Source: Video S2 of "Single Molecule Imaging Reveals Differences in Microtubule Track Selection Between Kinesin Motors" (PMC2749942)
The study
The authors image single kinesin motors in the cytoplasm of living cultured COS cells by TIRF microscopy, adjusted to reach about 500 nm into the cell, and ask how motors from different kinesin families use the varied microtubules present there.

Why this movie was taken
To see motors and microtubules at the same time in one live cell. The cell was transfected with mCherry-tubulin, which labels microtubules, and a day later with KHC(1-560)-3xmCit, a truncated, constitutively active, dimeric Kinesin-1 motor carrying three yellow fluorescent proteins. It was imaged about 5 h after that, at room temperature. One panel shows the periphery of the cell with the two channels merged; the caption does not state the colours, but motors are most likely green and tubulin red, as in the paper's similar movies. The yellow line marks the cell edge. The printed clock runs from 0.0 to 8.0 s over 81 frames, about 0.1 s apart. No scale bar is shown.

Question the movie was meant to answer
Where do Kinesin-1 motors move in the cell, and how do their movements relate to the labelled microtubules?

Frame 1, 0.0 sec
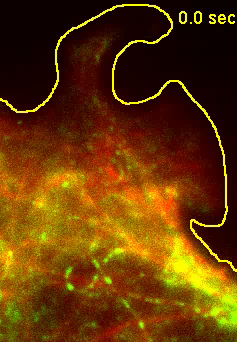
The system is the microtubule transport network at the edge of a living COS cell. Microtubules, marked by mCherry-tubulin, are polar tracks; Kinesin-1 is known to hydrolyse ATP and step along them in 8 nm strides toward the plus end, which usually points to the periphery. KHC(1-560) keeps the two motor heads and the dimerising coiled coil but lacks the autoinhibitory tail and cargo-binding regions, so it should walk without cargo or activation. The experiment asks whether these motors use all available microtubules or only some, a choice that could steer cargo.

At this moment the motors are unevenly distributed. In the cell interior, discrete motor puncta line up like beads along a few paths: one curls into a small loop, and another crosses beside the loop and runs straight away from it, out of the field on the side away from the hooked protrusion. A third, gently curved path carries puncta toward the concave margin along a visible tubulin filament. The loop is probably a bent, perhaps long-lived, microtubule, although its tubulin is faint here. The brightest nearby tubulin filament carries few motors, a first hint of selectivity that tubulin brightness alone would not predict. Beside the concave margin, motor and tubulin signals overlap in a dense mass, where motors may be accumulating, though thicker cytoplasm could also contribute. The thin outer protrusions hold little of either. A single frame cannot show which puncta are walking.

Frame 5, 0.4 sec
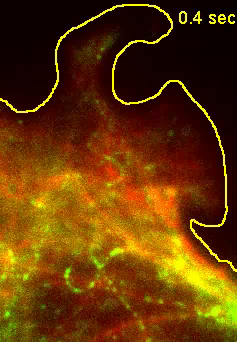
Kinesin-1 motors now shift along their tracks while the tracks themselves hardly move, which favours stepping over sliding microtubules. On the straight path, several puncta each move about half to one spot width away from the loop within 0.4 s, all in the same direction. On the loop, the clusters on one side hold nearly still for the first 0.1 to 0.2 s; then motor signal extends from the lower cluster around the bottom curve, nearly bridging a gap, while a faint punctum on the opposite arm edges up toward the crossing with the straight path.

Motors therefore seem to run down one arm of the loop, around the bottom and up the other. Because Kinesin-1 walks to the plus end, this suggests the polarity of both tracks, though 0.4 s is a short test and some puncta may instead be binding from solution or moving into the TIRF depth. Beside the loop, a compact cluster dims and gives way to a string of fainter puncta along the straight path, as expected if bunched motors separate as they step.

The nearby tubulin-bright filament stays sparsely used, so the selectivity persists. Small puncta are now clear in the hooked protrusion, so some motors do reach the outer periphery.

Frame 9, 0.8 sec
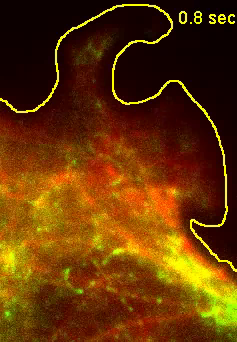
Kinesin-1 motors are now leaving parts of their tracks faster than others replace them. The far side of the loop and the straight path lose many of their puncta by 0.8 s, while the clusters on the opposite side of the loop dim only modestly; the lower of these creeps forward along the bottom curve, in the direction seen at 0.4 s, by less than a spot width. Kinesin-1 runs typically last about a second, so detachment within 0.4 s is plausible; motors stepping onward, leaving the TIRF depth or bleaching could also contribute.

Next to the loop, motor signal forms a bent shape that is probably two tracks meeting: the inner end of the straight path, and an arc that carries the loop's far arm across it toward the concave margin. The end of the straight path empties from about 0.5 s, while signal on the arc briefly reaches the crossing near 0.6 s before a gap opens again. Motors leaving the loop onto the arc would look like this, but crowding leaves it open here. The slowly moving clusters are probably motors held up by an obstacle or by each other, or continually replaced. The tubulin-bright filament still carries few motors, so the earlier hint of selectivity holds.

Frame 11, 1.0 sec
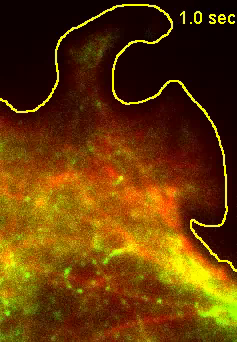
Kinesin-1 motors now re-decorate tracks that had been thinning out, so the earlier loss was probably one phase of ongoing exchange on a persistent microtubule. Along the loop's steady side, motors fill the arc between the two clusters at 0.9 s, and a distinct punctum remains there at 1.0 s. Beside the loop, the inner end of the arc that leads on from the crossing regains motors and rejoins its bright outer part, closing the gap. The loop keeps its shape.

At Kinesin-1's typical 0.5 to 1 µm/s, a motor would cover only about 0.1 to 0.2 µm in this time, close to the optical resolution limit. Stepping could fill short gaps, but new binding, or motors entering the TIRF depth, better explains an isolated punctum that becomes prominent at 0.9 s away from the loop and stays. A short motor-rich streak nearer the periphery, beside tubulin-bright material, also brightens nearly in place. This interval is too short to test direction by itself, but nothing in it opposes the direction seen earlier. The tubulin-bright filament is still sparsely occupied.

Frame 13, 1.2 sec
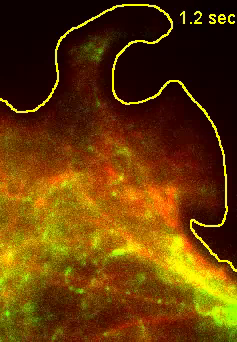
Kinesin-1 occupancy at the inner end of the arc beside the loop drops again: motors there fade at 1.1 s and are nearly gone by 1.2 s, while the arc's bright outer part stays put. Because the inner end empties without a matching punctum advancing, detachment or movement out of the TIRF depth fits as well as stepping; a stepping motor would probably cover only 0.1 to 0.2 µm in this time. The persistent bright part could reflect stalled motors or steady replacement.

On the loop, motor signal between the two steady clusters nearly disappears at 1.1 s and partly returns at 1.2 s, so the filling I took as re-decoration may be only frame-to-frame flicker. Nearer the periphery, the short motor-rich streak dims while motors mark a curved segment farther out, though I cannot link the two. Motor signal in the hooked protrusion becomes more compact and brighter, probably a local gathering of motors. The tubulin-bright filament remains sparsely occupied.

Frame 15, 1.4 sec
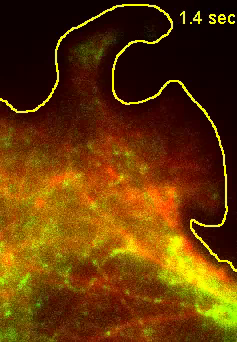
Kinesin-1 motors now turn over even where they had seemed fixed. On the loop, the lower cluster fades at 1.3 s as a punctum brightens on the opposite side; by 1.4 s both are dim, and the other steady cluster has thinned to faint puncta, although a faint trace still marks the whole curve. This weakens my idea of stalled motors and favours continual exchange, since the arc itself stays recognisable. Motors walking on around the curve would move in the direction seen at 0.4 s, but without a punctum visible in between I cannot say these did.

Left of the loop, a compact motor cluster brightens at 1.3 s and spreads into a short oblique streak by 1.4 s, probably motors separating along a microtubule, although new binding beside it would look similar. On the arc beyond the crossing, the bright part thins as motors reappear along its inner end, so this track is being reused.

Motors in the hooked protrusion become diffuse again, so their gathering at 1.2 s was brief. The tubulin-bright filament remains sparsely occupied, with one punctum near its end.

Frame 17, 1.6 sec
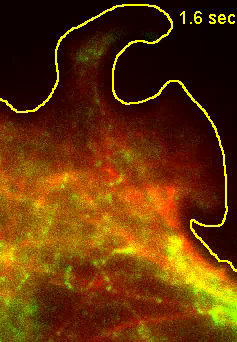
Kinesin-1 motors load the same loop again, supporting exchange on a persistent track. Motors fill its dim side at 1.5 s as a nearly continuous arc, then form a shorter, brighter row by 1.6 s as the lower tail empties. The two clearest puncta opposite lie beyond the crossing, on the neighbouring tracks, while the loop's own far arm stays dim. Motors may be stepping along the loaded side, but binding and detachment could produce the same pattern here.

To the left of the loop, the oblique motor streak thins into a narrow line, which fits motors spaced along one microtubule. On the arc leading from the crossing, motors concentrate in the bright outer part while its inner end breaks into separate puncta.

A faint, thin path carrying motor signal emerges in the neck of the hooked protrusion at 1.5 s and persists at 1.6 s. It is probably a microtubule by which motors could reach the outer periphery, although no punctum can be followed along it. The tubulin-bright filament loses the punctum near its end and remains sparsely occupied.

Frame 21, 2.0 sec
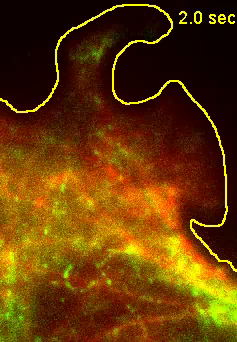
Kinesin-1 motors now occupy both arms of the loop. The first side stays decorated throughout, so the lull at 1.4 s was brief. At 1.8 s motors trace a thin oblique line on the opposite side, which is the loop's far arm running up to the crossing, and by 1.9 s they gather into a short streak at its lower end, separated from the loaded arc by a gap; by 2.0 s faint signal nearly closes that gap. The streak therefore forms where motors were already faintly present, and need not have come from the loaded side. Local gathering, binding from solution or entry into the TIRF depth could all contribute.

Left of the loop, the oblique row breaks into puncta and is lost by 1.9 s, while a compact punctum farther out holds nearly still.

Motors in the hooked protrusion sharpen into an oblique line, probably along a microtubule there, but the path in the neck is no longer continuous. The tubulin-bright filament may gain some motor signal at 2.0 s, a possible weakening of the selectivity that needs to persist.

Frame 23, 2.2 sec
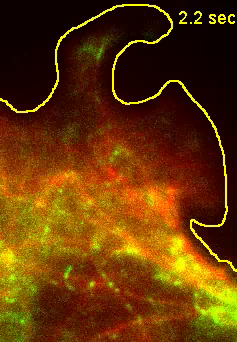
Kinesin-1 motors briefly fill the loop as one continuous arc, then leave its lower curve. At 2.1 s motor signal joins the loaded side, through the lower curve, to a punctum on the far arm, supporting a single curved track there. By 2.2 s the lower curve is faint, while the row on the loaded side and the far punctum remain. A loss across this curve within 0.1 s is too fast for motors to have walked around it; detachment or movement out of the TIRF depth fits better.

Beside the loop, puncta line up on the straight path beyond the crossing. The row shifts away from the loop, by about half a spot width in 0.2 s, in the same direction as at 0.4 s, so motors are probably stepping along one persistent microtubule.

Along the concave margin, motor signal resolves into separate clusters, while the tubulin-rich rim outside them stays motor-poor. The tubulin-bright filament shows no sustained gain, so the possible weakening of selectivity at 2.0 s is not supported. In the hooked protrusion, motors still mark a short oblique line.

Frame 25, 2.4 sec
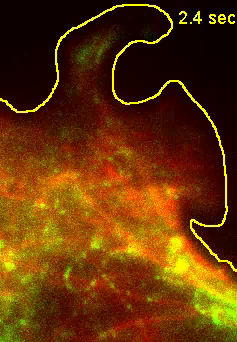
Kinesin-1 motors show one of the clearest runs so far, on the straight path beside the loop. A punctum that left the crossing at about 2.0 s keeps moving away from the loop, covering about one spot width by 2.4 s, while another farther along stays nearly in place. This steady shift fits stepping toward a plus end that lies away from the loop. Left of the loop, the compact outer punctum that had held still moves inward by over a spot width between 2.0 and 2.3 s before it is lost, so the track there may be oriented the opposite way to the usual outward one.

Motors also keep using both arms of the loop. The loaded side holds its row throughout, and its lower tail strengthens at 2.3 s before fading slightly. The far punctum stretches into a short streak pointing back toward the bottom, where signal stays broken; motors arriving behind it, or binding beside it, would look the same.

Nearer the periphery, the short motor streak gives way to a faint curved trace by 2.4 s, perhaps motors spreading along a bent microtubule. In the hooked protrusion, the sharp line softens into a diffuse, longer band, so that gathering was again brief. The tubulin-bright filament remains sparsely occupied.

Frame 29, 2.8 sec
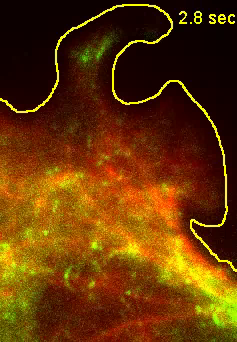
Kinesin-1 motors in the dense mass beside the concave margin disperse during this interval. Two bright clusters there at 2.4 s weaken from 2.5 s and are no longer distinct by 2.8 s, leaving a more even band along the tubulin-rich rim. Cytoplasmic thickness would not be expected to change so locally and quickly, so those clusters were probably transient gatherings of motors. Motors may have spread along the bundled tracks or detached, but no punctum can be followed out.

The loop keeps its motors on both arms. At 2.5 s the far punctum lengthens along the lower curve, then shortens again, while the loaded side thins at 2.7 s and partly recovers. Meanwhile the straight path beside it empties by 2.6 s, so neighbouring tracks load independently. Nearer the periphery, one punctum on the curved path can be followed from about 2.0 s, moving roughly two spot widths along the curve by 2.8 s, which fits a walking motor.

In the hooked protrusion, motors sharpen again into an oblique line with a punctum beside its base, brightest at 2.8 s. Motor signal there has nearly doubled since 0 s while that of the rest of the cell has fallen slightly, so beneath the flicker motors are accumulating in this protrusion. The tubulin-bright filament remains sparsely occupied.

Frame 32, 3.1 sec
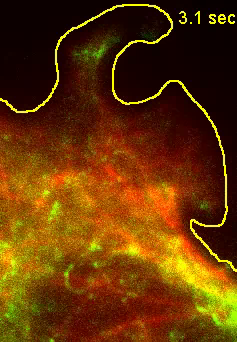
Kinesin-1 motors extend around the loop's lower curve again, in the same direction as at 0.4 s. After the loaded arm briefly separates into a bright upper segment and a lower punctum at 2.9 s, motors fill it again at 3.0 s, and the motor-occupied tail reaches farther along the bottom by 3.1 s while the upper arm stays occupied. This fits motors stepping from that arm toward the opposite one, with followers behind, but binding ahead of the tail could look the same. Meanwhile the far arm, occupied since about 1.8 s, loses most of its motors, and no punctum is seen replacing them.

Left of the loop and nearer the periphery, a faint motor row brightens and lengthens, mainly at its interior end. Several motors probably share one microtubule there, and growth at the interior end agrees with the inward movement seen on this path at 2.3 s.

In the hooked protrusion, motor signal links the oblique line to its base in a bend by 3.1 s, perhaps a curved or crossing track. The tubulin-bright filament remains sparsely occupied.

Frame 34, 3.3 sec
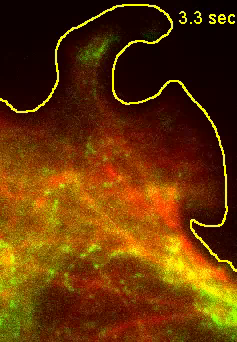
Kinesin-1 motors vacate the loop's far arm and retreat from its lower curve. The far arm, already fading at 3.1 s, holds no motor signal above its surroundings by 3.3 s. The tail along the bottom fades at 3.2 s and is lost by 3.3 s, while the upper arm breaks up, leaving a short middle segment. No motor-rich front crosses to the opposite arm, so although motors on this track tend to move that way, most of this loss looks like detachment or movement out of the TIRF depth before they complete the turn.

Beside the loop, a new motor cluster appears at 3.2 s and remains as a compact punctum, so loading continues locally while the loop empties. Farther toward the periphery, a bright motor streak thins into a longer, broken line, probably motors spacing out along one microtubule.

Motors also appear as a short oblique row below the neck of the hooked protrusion at 3.2 s, then gather into a blurred cluster. Inside the protrusion, the bend disappears but the oblique line persists, again favouring a lasting track there. The tubulin-bright filament remains motor-poor.

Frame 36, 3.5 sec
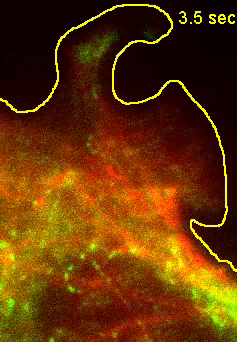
Kinesin-1 motors reload the loop's first arm, and the crowded arm now separates into individual puncta. The short middle segment extends upward at 3.4 s, then resolves by 3.5 s into three puncta along the same arc, with a faint tail at the bottom; the far arm stays empty. The lowest punctum begins to edge toward the bottom curve, the usual direction on this track, while growth at the segment's upper end needs new binding or arrivals from above.

At the crossing beside the loop, a single punctum stretches into a short oblique row along the straight path and aligned with a faint filament, so several motors probably share that microtubule. The cluster beside the loop that I called persistent at 3.3 s largely fades, so it too was transient.

A short motor streak strengthens in the neck of the hooked protrusion while the oblique line inside softens. This renews the case for a track through the neck, but no punctum can be followed into the protrusion. The tubulin-bright filament remains motor-poor.

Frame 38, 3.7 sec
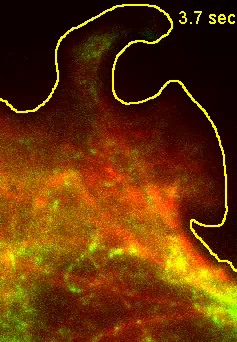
Kinesin-1 motors advance around the bottom of the loop while others outline its arm as part of a longer track. The lowest of the three puncta moves about one spot width along the bottom curve between 3.4 and 3.7 s, again away from the arm and toward the opposite side, and it trails signal behind it. This steady shift favours stepping over simple flicker. The other puncta give way to a thin trace, which by 3.7 s runs almost unbroken from the lower curve, up the arm, to the bright cluster above. Motors probably enter the loop from that side, along a microtubule that continues toward the periphery, though a crossing microtubule could look similar. The upper cluster also elongates outward.

On the arc beyond the crossing, motors strengthen into a short, bright streak. The oblique row on the straight path fades to a faint line, so neighbouring tracks still load independently.

Beside the concave margin, motors gather again into a bright cluster, showing that the dispersal at 2.8 s was temporary. The tubulin-bright filament shows at most a couple of faint puncta.

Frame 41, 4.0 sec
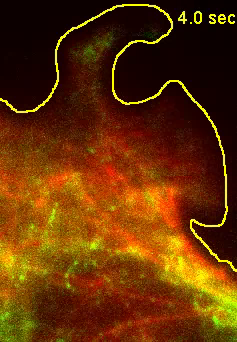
Kinesin-1 motors spread inward along a neighbouring track as the loop unloads. Left of the loop, a short motor cluster dims at 3.8 s, is joined by fainter puncta on its interior side at 3.9 s, and becomes a clear oblique row by 4.0 s whose interior end lies more than two spot widths from where the cluster began. Motors on this track have moved inward before, so stepping away from the cell edge fits best, although some may have bound ahead of the others. A row formed in nearly the same place earlier, which fits repeated use of one persistent microtubule whose plus end probably points inward.

On the loop, motors fill the arm and lower tail at 3.8 s. The tail's leading punctum is a little farther along the bottom than at 3.7 s, then the upper arm thins at 3.9 s and most of the tail is lost by 4.0 s. The motors thus advance a short way and then detach or leave the TIRF depth. The compact upper cluster is now separated by a gap, so the continuous track I proposed at 3.7 s remains unconfirmed.

The arc beyond the crossing loses its bright streak, and the tubulin-bright filament remains motor-poor.

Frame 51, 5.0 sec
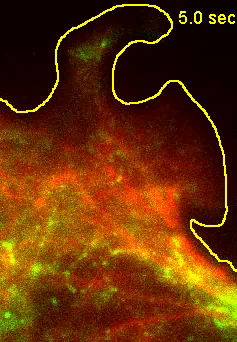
Kinesin-1 motors shift their occupancy from the loop's upper arm to its lower curve over about half a second. They decorate the whole arm at 4.2 s, thin out above by 4.5 s, and form a bright stretch along the bottom by 4.8 s. The leading signal moves steadily forward, by more than a spot width between 4.3 and 4.8 s, repeating the run at 3.7 s in place, pace and direction. Stepping along one microtubule explains this better than chance binding and detachment. By 5.0 s the stretch breaks into puncta; a bright cluster beside the loop lies on the neighbouring tracks beyond the crossing and so is not the front of this row.

One punctum at the top of the loop, on the side where motors seem to enter, holds its position from 4.2 to 4.8 s, when a freely stepping motor would probably cover 0.3 to 0.6 µm. It is therefore probably stalled or repeatedly replaced, so local pausing can coexist with the turnover seen at 1.4 s.

The oblique row left of the loop empties, then faintly reappears in place, supporting reuse of one track. Motors in the hooked protrusion sharpen again, while the tubulin-bright filament remains motor-poor.

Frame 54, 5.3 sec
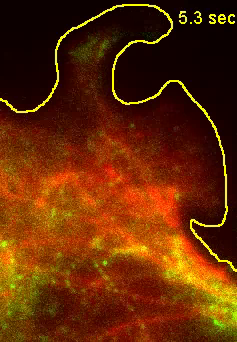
Kinesin-1 motors now load the straight path that crosses beside the loop, while the loop itself thins out. The loop's long-loaded arm stays decorated through 5.2 s, then breaks into a few faint puncta by 5.3 s, and its far arm remains nearly empty. On the straight path, a short streak forms at 5.1 s near the cluster already lying beyond the crossing, then dims and becomes a spaced row of puncta leading back up to the crossing. These are two separate microtubules, so motors loading one while leaving the other need not be the same convoy; separate binding and detachment fit.

A compact, bright punctum sits at the inner end of the arc, just past the crossing, and holds still from 5.0 to 5.3 s. It lies well away from the punctum that paused at the loop's top from 4.2 to 4.8 s, so this is a second pause site. A crossing microtubule could hold up a motor group here, or the site could keep being refilled.

Left of the loop, a compact cluster disperses by 5.1 s. In the motor-poor outer cytoplasm below the hooked protrusion, an isolated punctum appears at 5.1 s and stays put, probably a locally bound motor. The tubulin-bright filament remains motor-poor.

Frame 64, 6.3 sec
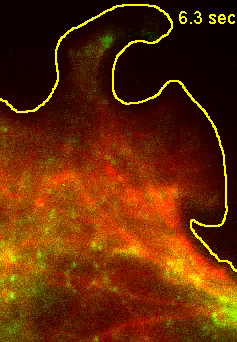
Kinesin-1 motors leave the paused site at the crossing and move out along the arc. The punctum holds until about 5.4 s, then advances steadily along the arc's inner end, by nearly two spot widths by 5.9 s, and merges with signal reaching the arc's bright outer part at 5.8 to 6.0 s before this stretch fades. A compact punctum shifting along the track frame by frame is one of the clearest signs of stepping here, and it continues the route around the loop, through the crossing and on toward the concave margin. Release of motors held up at the crossing would explain the wait followed by a run.

Below the crossing, the straight path empties by 5.8 s, then motors trace it again at 6.1 s, so the microtubule outlasts the motors' stays. The loop keeps only faint puncta.

In the hooked protrusion, motors along the oblique line concentrate toward its outer end, forming a compact bright punctum by 6.3 s. The gradual outward shift fits plus-end-directed stepping, but earlier gatherings here were brief. The tubulin-bright filament remains largely motor-poor.

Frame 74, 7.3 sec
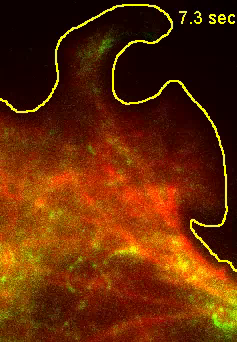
Kinesin-1 motors gather in the dense tubulin-rich band beside the concave margin, then thin out again within about a second. Motor signal merges into an elongated streak at 6.6 s, resolves into two compact clusters by 7.0 to 7.1 s, and dims by 7.3 s. The clusters re-form at similar places without advancing along the band, so motors probably crowd briefly at preferred sites or where microtubules overlap.

The loop is partly reloaded: one arm regains its row at 6.8 s, and motors return to the far arm at about 6.9 to 7.0 s, for the first time in strength since 3.1 s, tracing it up to the crossing. By 7.3 s fragments mark both sides, and the arc that continues the loop beyond the crossing brightens along its length. Occupancy thus appears along the route in the order motors travel it, which fits stepping, although no single punctum can be followed all the way.

In the hooked protrusion, the compact punctum spreads back into an oblique line instead of continuing outward, weakening my hint of plus-end-directed stepping there. Below its neck, motors also form a short oblique row. The tubulin-bright filament remains largely motor-poor.

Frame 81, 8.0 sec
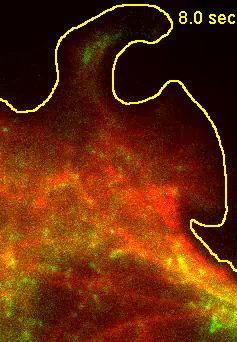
Kinesin-1 motors unload most of the loop as the movie ends. Motors extend from the lower left punctum along the bottom curve at 7.4 to 7.5 s, the direction they have repeatedly taken, but most of that row is gone by 7.6 s, so detachment or exit from the TIRF depth is again likely. Only scattered puncta remain by 8.0 s. Motor occupancy of the loop has declined more than the diffuse signal around it, so bleaching alone may not account for the loss.

On the arc that continues the loop, the bright outer stretch fades and motors concentrate at the end nearer the crossing by 7.8 to 7.9 s. In the hooked protrusion, an outer punctum at 7.4 to 7.5 s gives way to a gathering at the line's inner end by 8.0 s. This argues against steady outward accumulation along that line, yet the protrusion as a whole still holds more motors than at 0 s.

The tubulin-bright filament remains motor-poor, so track use stayed selective for 8 s while individual motors turned over. In other work, Kinesin-1 moves preferentially along stable, acetylated or detyrosinated microtubules, which often look curved (PMC9998657); that probably explains the choice, but these modifications are not labelled here.

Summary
Kinesin-1 motors bind microtubules, step along them using ATP, and detach. This truncated motor is constitutively active, so its distribution reflects how it engages tracks without cargo or autoinhibition. At 0.0 s, motors formed beaded rows along a small loop, a straight path that crosses beside it and a third filament, while the brightest tubulin filament nearby carried few. The loop continues through the crossing as an arc toward the concave margin, so it is probably one long, bent microtubule. Motors moved along it one way: down one arm, around the bottom, up the other and out along the arc (0.4, 3.7, 4.8, 5.9 s). On the straight path they moved away from the loop (0.4, 2.4 s), and on an oblique path to the left they moved inward (2.3, 4.0 s). Binding and detachment were superimposed on this stepping. The loop was dim at 1.4 s, lost its far arm by 3.3 s, regained it briefly near 7.0 s and ended with scattered puncta, whereas motor signal in the hooked protrusion nearly doubled by 2.8 s. Bleaching probably explains part of the general dimming, but the loop lost more signal than its surroundings.

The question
The movie answers the question largely. Kinesin-1 motors move along a subset of paths: motors marked about a quarter of the loop's length at any moment, but only about one twentieth of the tubulin-bright filament, close to background. Tubulin brightness does not predict use, since the loop is faint and another clearly labelled filament does carry motors, mainly before 2.5 s. Neighbouring tracks have their own directions; as Kinesin-1 walks to plus ends, the left oblique track probably points inward and not toward the edge. Typical shifts were one to two spot widths per second, faster in the clearest runs. Without a scale bar this is only an estimate, but for diffraction-limited spots it is compatible with Kinesin-1's usual 0.5 to 1 µm/s. Single motors could rarely be followed for a full run, so run length remains unresolved. The movie does not show what distinguishes the preferred tracks.

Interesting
Kinesin-1 prefers a tightly curved track with little tubulin label (0.0, 2.8, 4.0 s). Stable microtubules are often curved, and Kinesin-1 favours them in other cells (PMC9998657), but acetylation by itself does not change its speed or run length in vitro (PMC3411631). I am confident about the loop, unsure about the cause. Staining the same cell afterwards for acetylated and detyrosinated tubulin and for MAP7, which recruits this kind of truncated motor (PMC6446838), would test this.

Motors accumulate in the hooked protrusion, where tubulin signal is weak (2.8, 8.0 s). In HeLa cells a similar truncated motor accumulates in cell corners, where plus ends are concentrated (PMC6446838). The gain is clear, but motors shifted both ways along the line, so steady outward delivery is not shown. Labelling plus ends with EB3 and testing nocodazole would help.

Motors paused at two separate sites: the loop's top (4.2 to 4.8 s) and just past the crossing (5.0 to 5.4 s). From the second they then moved out along the arc by 5.9 s. A microtubule crossing may hold up and release motors; confidence is moderate for the pause and run, low for the cause. Sparser labelling and super-resolution imaging of the crossing could separate stalling from repeated rebinding.

